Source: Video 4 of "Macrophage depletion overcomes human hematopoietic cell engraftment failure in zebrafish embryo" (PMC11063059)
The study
The authors label human blood cells (Jurkat leukemia cells or cord blood CD34+ cells) with a lentivirus encoding a nuclear green fluorescent protein, inject them into living zebrafish embryos, and follow them by live imaging.

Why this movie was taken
It is part of following injected cells in real time in the host. Jurkat cells carrying nuclear GFP (green) were injected into a zebrafish embryo at 30 hours post fertilization. Grey is the transmitted-light view of embryo tissue; host cells carry no visible fluorescent label here. Single panel, confocal; each frame is a maximum projection of 3 planes 1 µm apart. The printed clock is in hours:minutes, 00:00 to 03:45 over 76 frames, so about 3 min per frame. Scale bar 25 µm according to the legend. No anatomical structure is labelled.

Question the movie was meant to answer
What happens to individual human cells in the embryo during the first hours of imaging after injection?

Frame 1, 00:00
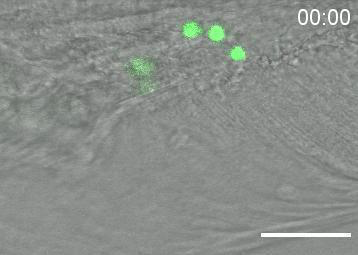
The system is a human-to-fish graft: Jurkat cells, a human T-cell leukemia line, lodged in a living zebrafish embryo injected at 30 hours post fertilization. Nuclear GFP marks only the human cells and reports where their nuclei are, how compact they are and whether they stay intact; their cytoplasm and membranes are unseen. At this age the host has a beating heart and working macrophages and early neutrophils, but no mature T or B cells, so adaptive rejection is not expected. Injected cells could survive, divide, move, be carried off by blood, die, or be engulfed by phagocytes, and the movie asks which fate individual cells meet.

At the start, three separate, round, strongly GFP-positive bodies sit in granular host tissue, with two dimmer, diffuse ones nearby. The tissue borders a clear, striated sheet that looks like fin fold with its supporting fibres, so this is probably the ventral tail. The bright bodies measure only about 4–5 µm across. They may be condensed nuclei or fragments of dying cells, but other movies of this study also show unfragmented Jurkat nuclear bodies of 4–7 µm, so size alone does not mark them as dying. The dim pair could be nuclei losing GFP or simply lying outside the thin imaged slice. No host phagocyte can be identified, so engulfment remains untested.

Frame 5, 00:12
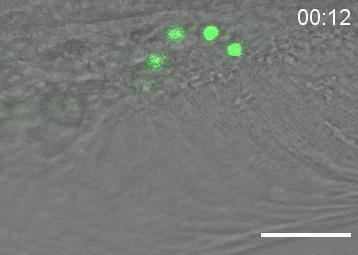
The GFP-labelled bodies are being rearranged locally rather than swept away. One of the three bright bodies leaves its neighbours steadily, by about 3.5 µm once their own small drift is allowed for, and heads toward the dim pair. The upper dim body stays roughly in place until 00:09, then shifts about 5 µm toward it in the last three minutes, so the gap between them roughly halves to about 9 µm. These opposing paths cannot be simple drift of the embryo, and 0.3–2 µm/min is far too slow for free transport in blood. The other two bright bodies nearly keep their spacing and show no division or fragmentation.

The upper dim body first fades and spreads, then becomes compact and brighter by 00:12. This weakens the earlier idea that it was losing GFP; it more likely moved into the thin imaged slice, though nuclear compaction is possible. The departing body's dimming may equally be a change in depth. The Jurkat cells may be crawling, or an unlabelled host phagocyte may be moving the bodies, but neither a human cell outline nor a phagocyte can be identified.

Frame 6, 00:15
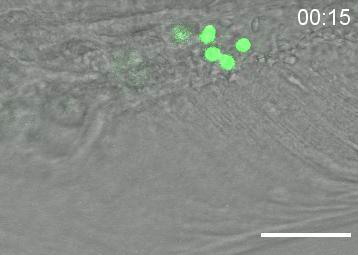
The graft now appears as a tight cluster of four strongly GFP-positive bodies where two lay three minutes earlier. Two of them touch as a pair, and the uppermost has become oval. Each is still about 4–5 µm across, so two bodies splitting into four is unlikely, because the pieces should be smaller. Mitosis is also a poor fit: in another movie of this study a dividing Jurkat nucleus keeps its GFP on the chromosomes, as a body about 11 µm across that parts into two matching bars, and nothing like that precedes the new bodies here. More likely, nuclei or nuclear fragments entered the thin slice from another depth. The granular host tissue changes texture at the same time. The body that had departed toward the dim pair fades to about half its signal, and the one that had brightened to meet it at 00:12 is lost from its place, leaving only faint haze nearer the old position of the pair.

Rapid migration, about 16 µm if that lost body joined the cluster, remains possible, as does gathering of fragments inside an unseen phagocyte. Such abrupt change between frames makes the individual paths inferred at 00:12 less secure.

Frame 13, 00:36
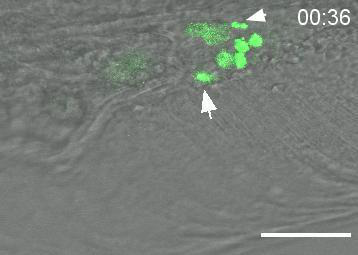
The Jurkat graft passes from a quiet phase to an abrupt change. Until 00:30 the four bright bodies hold nearly the same arrangement, arguing against active migration. A compact dim body is again visible by 00:24, close to where the dim pair first lay but about 7 µm from where the brightened body was lost at 00:15. Whether it is that body returning or its former partner cannot be told, so the suggestion that one joined the cluster stays open.

By 00:33 the GFP pattern is more varied: a briefly angular body, a dimmer round one, an oval one at the cluster's edge, and a small piece that by 00:36 looks like two joined beads, each about 2 µm across. The authors' arrows, present from 00:36, mark the beads and the oval body, which has moved about 2 µm farther from the cluster. Such small, compact pieces suggest nuclear fragmentation in dying cells, but no intact parent nucleus is seen breaking up.

The neighbouring haze, about 12 µm long, could be GFP leaking from a ruptured nucleus. However, tissue texture changed simultaneously, so a shift in depth may explain much of this. Phagocyte uptake remains unproven.

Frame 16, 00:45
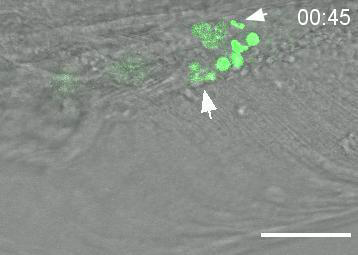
At least one Jurkat nucleus or nuclear remnant now breaks apart. The oval GFP-positive body at the cluster's edge stretches into an oblique bar by 00:39, separates into two unequal pieces by 00:42, and by 00:45 is a dimmer, irregular group about 7–8 µm across. It dims because its material spreads: peak GFP falls by about a third while the area grows by about half and the total hardly changes, so the pieces have not yet been lost or quenched. Its neighbours stay bright, so a general focus shift is a poor explanation. The bar briefly resembles a metaphase plate, but a dividing Jurkat nucleus elsewhere in this study parts into two matching bars about 7 µm long; the small unequal pieces here fit nuclear fragmentation in a dying cell better. Breakdown inside a phagocyte is possible, though none can be identified.

The middle body of the cluster also lengthens, then forks toward its outer neighbour, so it is deformable or itself composite. The dimmer round body becomes uniformly bright, through compaction or a depth change. The paired beads merely tilt.

The haze I suggested was leaked GFP remains confined and narrows to about 9–10 µm; free GFP should disperse within seconds, so a cell or intact nucleus probably encloses it.

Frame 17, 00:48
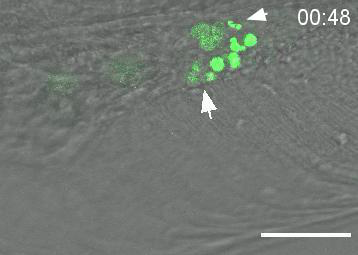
The fragmented Jurkat nucleus or remnant keeps coming apart. The irregular group at the cluster's edge has resolved into a small compact piece, about 3 µm across, and two fainter patches, with a nearly signal-free gap between them. The group's total GFP has hardly changed since 00:36, so the nuclear material is being partitioned rather than dispersed or digested. This strengthens the case for fragmentation over division, which should give two matching bodies, and suggests that the pieces remain near one another in a dying cell or an engulfing one, although no engulfing cell is identifiable.

The forked body now stands clear of the oval one beneath it and shows a constricted knob and a side arm, as expected of a budding, fragmenting nucleus or of several touching pieces. Most of the cluster shifts together by under 1 µm, probably tissue drift; the round body moves about 1.7 µm, slightly more than its neighbours.

The dim body I called haze stays 9–10 µm wide with a clearer lobed outline, so it may be an intact Jurkat nucleus rather than leaked GFP.

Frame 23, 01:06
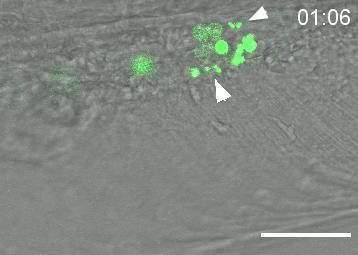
The damaged Jurkat nucleus stays fragmented, but its pieces regroup instead of dispersing. They line up by 00:57, gather into one irregular clump about 4–5 µm across by 01:03, and separate into a larger piece and two small ones by 01:06. Their total GFP at 01:06 is still about what it was at 00:36, so a shared enclosure or cell probably holds them. The paired beads also repeatedly change orientation while staying together. Apoptotic fragments carried inside a moving phagocyte would explain both, as would a blebbing, dying Jurkat cell, but no enclosing cell can be identified.

The forked body and its neighbours pass through ring- and chain-like contacts, and saturated GFP prevents distinguishing fusion from overlap. The round body stays compact and moves mostly after 01:00, about 3.5 µm in six minutes, toward the dim lobed body; its neighbours do not follow, so something acts locally.

The lobed body extends a third lobe without brightening, so it may be an irregular nucleus or several. The isolated dim body abruptly sharpens and brightens at 00:54, probably because a nucleus entered the thin slice.

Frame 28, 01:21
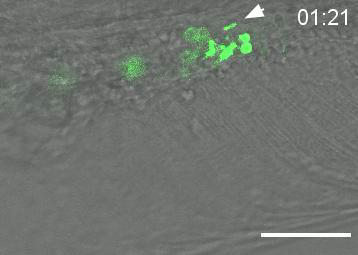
The damaged Jurkat nucleus now all but disappears as a bright GFP source. Its pieces stretch into a faint streak about 10 µm long by 01:12, leave one small spot by 01:15, and fade to haze by 01:21. Their total GFP, roughly steady since 00:36, falls by about 80% in these 15 minutes. Neighbouring bodies stay bright, ruling out general bleaching. GFP quenching or digestion in an acidic phagosome could explain this, as could leakage or exit from the thin slice. One piece separates by 01:09 and moves into the lower lobe of the dim body by 01:15, so the shared enclosure I proposed is less secure.

The formerly compact round body touches the forked body at 01:12, and a ragged, elongated body stands in its place at 01:21. This could be a second nucleus fragmenting, although contact makes its identity uncertain. The outer two round bodies stay paired, while the beads become a rod about 4 µm long. The isolated dim body persists and only drifts, so no comparable breakup is visible there. No phagocyte can be identified.

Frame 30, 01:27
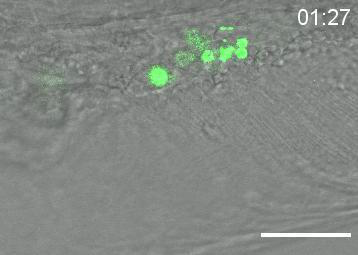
A bright, round Jurkat nucleus or remnant, about 6 µm across, joins the visible graft on the side of the isolated dim body. It appears by 01:24 where there was almost no GFP, and stays put. The dim body is still present then, about 11 µm away, so it did not simply brighten in place; by 01:27 it has vanished. GFP synthesis and maturation are too slow to explain the newcomer, so it probably entered the thin slice from another depth or was carried in. Whether the dim body left the slice or was moved cannot be told, as tissue texture also changes.

The ragged body bends into an L by 01:24, then rounds up to about 4 µm without losing visible pieces. This weakens my 01:21 suggestion of a second nucleus fragmenting; reversible deformation or rearranged contacts fit better. The forked body also shortens, while the outer pair stays together. The dim lobed body now separates into an elongated upper part and a rounded lower one, favouring two nuclei. No phagocyte can be identified.

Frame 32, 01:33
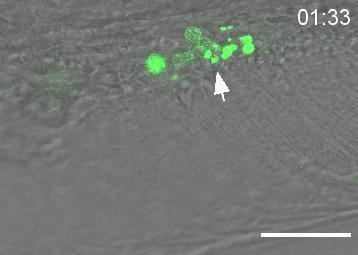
A second Jurkat nucleus or nuclear remnant now breaks apart. The body that had rounded up beside the forked one opens into a GFP-positive ring with a dim centre by 01:30, where the authors place their arrow. By 01:33 it has resolved into two compact pieces about 2 µm across and a fainter third. Its neighbours stay bright and whole, so a focus shift is a poor explanation, and several small unequal pieces do not fit division. In other dying cells, chromatin condenses into a peripheral ring before the nucleus fragments; something similar probably happens here, although pieces arranged around a vacuole would look the same. This revives the second fragmentation I discounted at 01:27.

The large round newcomer stays intact but moves about 3.5 µm, mostly before 01:30, while the outer pair shifts about 2 µm in a different direction, so simple tissue drift cannot explain both. The lower dim nucleus stretches toward the fragments, and a faint GFP-positive spot appears below it. No engulfing phagocyte can be identified.

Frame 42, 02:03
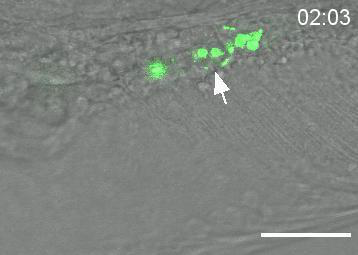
The dying part of the graft now involves more Jurkat nuclei, and its fragments keep being repacked. Between 01:39 and 01:48 the upper dim nucleus rounds up to about 5 µm with a brighter rim, shrinks and disappears from its place, while a compact ring-shaped body appears nearer the fragments. The lower dim nucleus is also gone by 01:54, when small rings and pieces crowd beside the arrow. Chromatin condensation followed by fragmentation would explain this, although I cannot trace each dim nucleus into particular pieces, and loss from the thin slice is possible.

The arrowed fragments regroup by 01:39, string out by 01:48, and lie among about ten pieces by 01:57. By 02:03 two compact bodies about 3 µm across and a few remnants remain there, through regrouping, clearance or a depth change. The forked body meanwhile joins the outer pair in a tight clump.

The large round body stays whole, so breakup is not uniform; its late dimming fluctuates and need not mean GFP loss. Such persistent reshuffling fits fragments handled by a phagocyte, but none can be identified.

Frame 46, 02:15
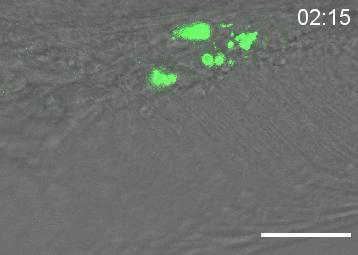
A large GFP-positive Jurkat nucleus joins the graft while the older remnants keep being repacked. It appears by 02:09 beside a fainter haze, then lies about 11 µm nearer the fragments at 02:12 and stays there. At roughly 10 × 5 µm, with a blunt leading end and tapered rear, it fits an intact nucleus in a squeezed or crawling cell. If it is the same nucleus at both times, about 3.5 µm/min is possible for crawling, but passive delivery followed by lodging, or entry from another depth, is equally plausible.

The large round body brightens again, confirming that its dimming was not lasting GFP loss, then becomes indented and two-lobed at 02:15. This could be deformation, overlap or early fragmentation.

The tight clump extends a string of pieces at 02:06 and is smaller by 02:09, when round bodies form a chain. By 02:15 two touching bodies, 3–4 µm across, dominate there. Phagosome handling or merging could do this, but no host phagocyte can be identified.

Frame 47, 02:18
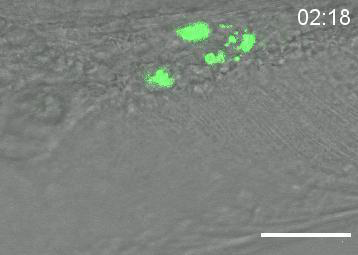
The Jurkat graft now splits into two behaviours: the larger nuclei change shape but stay whole, while the small remnants are still being repacked. The elongated newcomer keeps its position and draws in its tapered rear, shortening from about 10.5 to 9.5 µm and widening slightly. A deformable nucleus relaxing after its cell lodged would do this, so there is no sign of continued crawling. The two-lobed body becomes a single wedge with a faint fringe on the side away from the fragments. Its lobes have not separated, which weakens the early fragmentation I raised at 02:15 and favours deformation or rotation.

Among the remnants, the angular body compacts into an oval about 4–5 µm across, with several small pieces beside it. The touching pair becomes joined by a broad bridge, and its partner nearer the small pieces turns ragged, through contact, overlap or breakup. Tissue texture also changes, so a small depth shift may contribute. Handling by a phagocyte remains possible but unseen.

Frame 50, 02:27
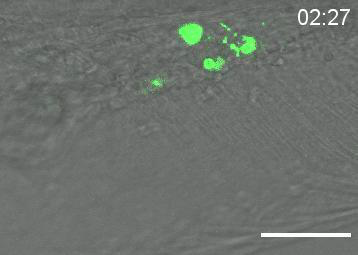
The graft's two larger nuclei now diverge: one rounds up while the other almost disappears. The elongated newcomer shortens slowly until 02:24, then more abruptly, from about 9.5 µm long at 02:18 to a nearly round 6–7 µm at 02:27, and hardly changes position. This extends the relaxation proposed at 02:18, as expected if a squeezed or polarised Jurkat cell rounds up, though rotation toward an end-on view or early condensation remains possible. It stays bright and unfragmented.

The wedge-shaped nucleus shrinks from about 8 µm to a faint core about 3 µm across with haze around it. Its steady loss while neighbours stay bright rules out general bleaching. Leakage, GFP quenching in a phagosome or exit from the thin slice could explain it; its earlier dimming reversed, so death is not established.

Among the remnants, the oval body becomes notched where small pieces adjoin it, while the joined pair persists. Repacking continues, but no phagocyte is identifiable.

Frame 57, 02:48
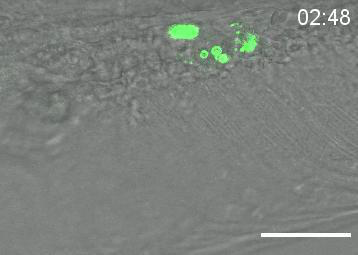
The graft's surviving large nucleus re-elongates, while a fading nucleus or remnant joins the pool of small pieces. The large nucleus flattens from a nearly round 6–7 µm at 02:27 to about 8.5 × 4.5 µm and shifts about 2 µm away from the fragments, mostly after 02:36. It stays bright and whole, so the rounding I described was reversible and not early condensation; crawling or squeezing between host cells probably reshapes it.

The faint core opens into haze, then an oblique streak by 02:33, and its weak signal moves roughly 9 µm toward the joined pair by 02:42. Coherent movement argues against free GFP leakage and fits material carried inside a cell, perhaps a phagocyte, although none is identifiable.

The joined pair resolves into rounded bodies, and a third appears beside it by 02:45; two are dim-centred rings, 2–3 µm across, by 02:48. Peripheral chromatin condensation or fragments in vacuoles would explain them, with focus contributing. The notched oval body turns ragged, its pieces forming an arc.

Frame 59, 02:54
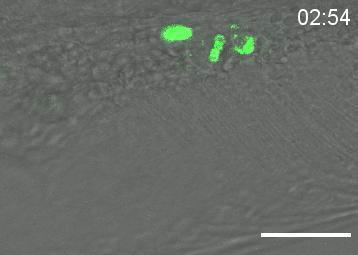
The dying remnants are reorganised again while the surviving large nucleus stays whole and shifts slightly farther from them. At 02:51 the single ring-shaped body nearly touches its neighbours and the solid one spreads into a short string. By 02:54 these bodies have been replaced by a column about 7.5 µm long, lying across their former line, with a small ring still visible at one end. Rearrangement without dispersal fits apoptotic pieces held and turned inside one cell, perhaps a phagocyte, but none can be identified, and individual pieces cannot be followed through this step.

The neighbouring ragged body opens into a crescent around a dim centre. Chromatin condensed against one side of a nucleus, or fragments pressed around a vacuole, would look like this.

The large nucleus moves nearly 2 µm, mostly after 02:51, but the tissue and the crescent drift about 0.8 µm the same way, so only about 1 µm is its own. Slow crawling or local squeezing could produce that small remainder. Tissue texture also changes at 02:54, so a depth shift may contribute to the remnants' new shapes.

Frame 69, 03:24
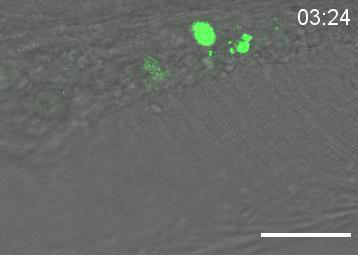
The surviving large Jurkat nucleus reverses course and moves into the area its fragmented neighbour is losing from view. It barely moves until 03:03, then speeds up, covering nearly 5 µm of its 7–8 µm path after 03:18 while rounding to about 7 × 6 µm. The crescent's remnants stay put, so drift cannot explain this; a crawling Jurkat cell, or host tissue pushing it, could. The retreat I described by 02:54 was therefore not lasting.

The column separates at 03:00, regroups into three touching bodies by 03:09, blurs and dims by 03:15, and leaves one small spot by 03:24. GFP quenching or digestion in a phagosome fits, as does exit from the thin slice. The crescent resolves into a compact lobed body with small satellites and keeps its total GFP, consistent with persistent apoptotic fragments.

Farther from the remnants, a GFP-positive body brightens abruptly by 03:09, then spreads and fades. It lies only about 3 µm from where the wedge-shaped nucleus faded at 02:27. It is probably a nucleus passing through the slice, perhaps that same one returning, although rupture is possible. This weakens any reading of the 02:27 fading as death. No phagocyte is identifiable.

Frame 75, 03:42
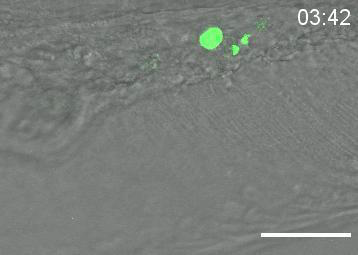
The graft ends this interval with one intact Jurkat nucleus beside a dwindling set of remnants. The large nucleus continues toward them by about 2.5–3 µm until 03:30, then nearly stops, and its long axis tilts while it stays bright and 6–7 µm across. Its earlier burst was therefore brief; the cell probably lodged, or local pushing eased.

The lobed remnant and its satellites draw into a chain by 03:30, fold into an upright column by 03:36, compact to about 3 × 5 µm by 03:39, and separate into two pieces 2–3 µm across by 03:42. Their total GFP holds steady until 03:33, then falls by about half in nine minutes. Repeated repacking followed by loss fits apoptotic pieces being degraded or quenched in a phagocyte. However, the drop is abrupt, and the thin slice could miss small pieces while retaining a large nucleus; a faint patch appearing beyond them by 03:39 could be displaced material. No phagocyte is identifiable.

The distant diffuse nucleus fades further, in place, while host texture changes, so departure from the slice remains likelier than rupture.

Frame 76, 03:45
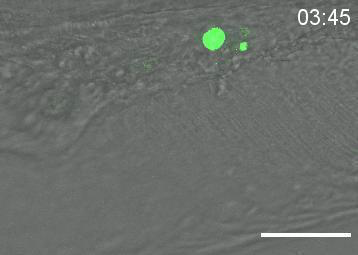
The graft ends with one intact, round Jurkat nucleus beside a single compact remnant. The two remnant pieces, each 2–3 µm across, are replaced by one of the same size, roughly midway between their former places, with only faint GFP specks and a small dim patch nearby. Because the single piece is no bigger than either of the two, loss of one from view or overlap in depth explains the change better than merging. Degradation or GFP quenching in a phagosome would fit the dwindling signal, but host texture also changes, so exit from the thin slice is possible. The faint patch beyond them is gone; whether it became the dim patch now nearer the remnant cannot be told.

The large nucleus stays bright at about 6.5 µm, becomes rounder and shifts less than 1 µm, consistent with a lodged, whole cell.

Over the movie, the Jurkat nuclei meet different fates: some probably die and fragment, while at least one persists. No division is convincingly seen, and engulfment by host phagocytes remains an inference.

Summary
The system is a graft of human Jurkat leukemia cells in a living zebrafish embryo. Nuclear GFP reports the position, compactness and integrity of human nuclei, while host cells and human cytoplasm are unlabelled. At 00:00 the graft has three compact bodies, 4–5 µm across, and two dim ones. More bodies appear by 00:15, probably from another depth. From 00:39 to 00:48 one nucleus or remnant stretches and breaks into unequal pieces. These keep roughly their total GFP until about 01:06, then lose about 80% of it by 01:21. A second opens into a ring at 01:30 and splits by 01:33. Further pieces crowd together until about 02:00. The remnants regroup repeatedly and show dim-centred rings at 02:48. One group fades between 03:00 and 03:24, and the last one loses signal only after 03:33. Meanwhile a large nucleus, which comes into view at 02:09–02:12, changes shape reversibly, moves toward the remnants mainly from 03:18 to 03:30, and is round and whole at 03:45 beside one remnant 2–3 µm across. Probably some Jurkat cells die by nuclear fragmentation while at least one persists.

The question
The movie answers this partly. Individual human nuclei meet different fates: some, or remnants of them, fragment into small, unequal pieces (00:42–00:48 and 01:30–01:33, where the authors' arrows point), and their signal dwindles by 03:45. At least one large nucleus stays intact from about 02:12 to the end. No division is convincingly seen: in another movie of this study GFP stays on the chromosomes of a dividing Jurkat nucleus, which parts into two matching bars, unlike the pieces here. Fragmentation fits apoptosis, but no death marker confirms it. Repeated repacking and fading suggest uptake and degradation by host phagocytes, yet none can be identified. In the study's movie with labelled macrophages, two days after transplantation, macrophages do overlap Jurkat bodies, but an arrowed body stays in one piece, so fragmentation need not follow from uptake. Nuclei also enter and leave the thin imaged slice, so disappearance does not prove clearance, and fates cannot be counted.

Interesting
1. Nuclear pieces turn and regroup without scattering, and one broken nucleus holds its total GFP for about half an hour before fading within about 15 minutes. A phagocyte, or the dying cell itself, may enclose the pieces. Fairly sure of the repacking and of the late loss of signal, unsure of the container. Test: image deep stacks in embryos with labelled macrophages and neutrophils, use a pH-sensitive dye on the Jurkat cells, and deplete macrophages.

2. Some bodies form GFP-positive rings with dim centres (01:30, 02:48). They could be nuclei with chromatin condensed at the rim, or fragments pressed around vacuoles. Sure of the rings, unsure of their cause. Test: combine a histone marker, a caspase reporter and phagosome-membrane labelling at finer depth sampling.

3. The large nucleus rounds up, re-elongates and approaches the shrinking remnants after 03:18. Its cell could be crawling, perhaps into vacated space, or host tissue could be pushing it. Fairly sure of the movement, unsure of the cause; any attraction to dying cells is speculative. Test: label Jurkat membranes and actin, inhibit actin or myosin in the Jurkat cells before injection, and track nearby inert beads.

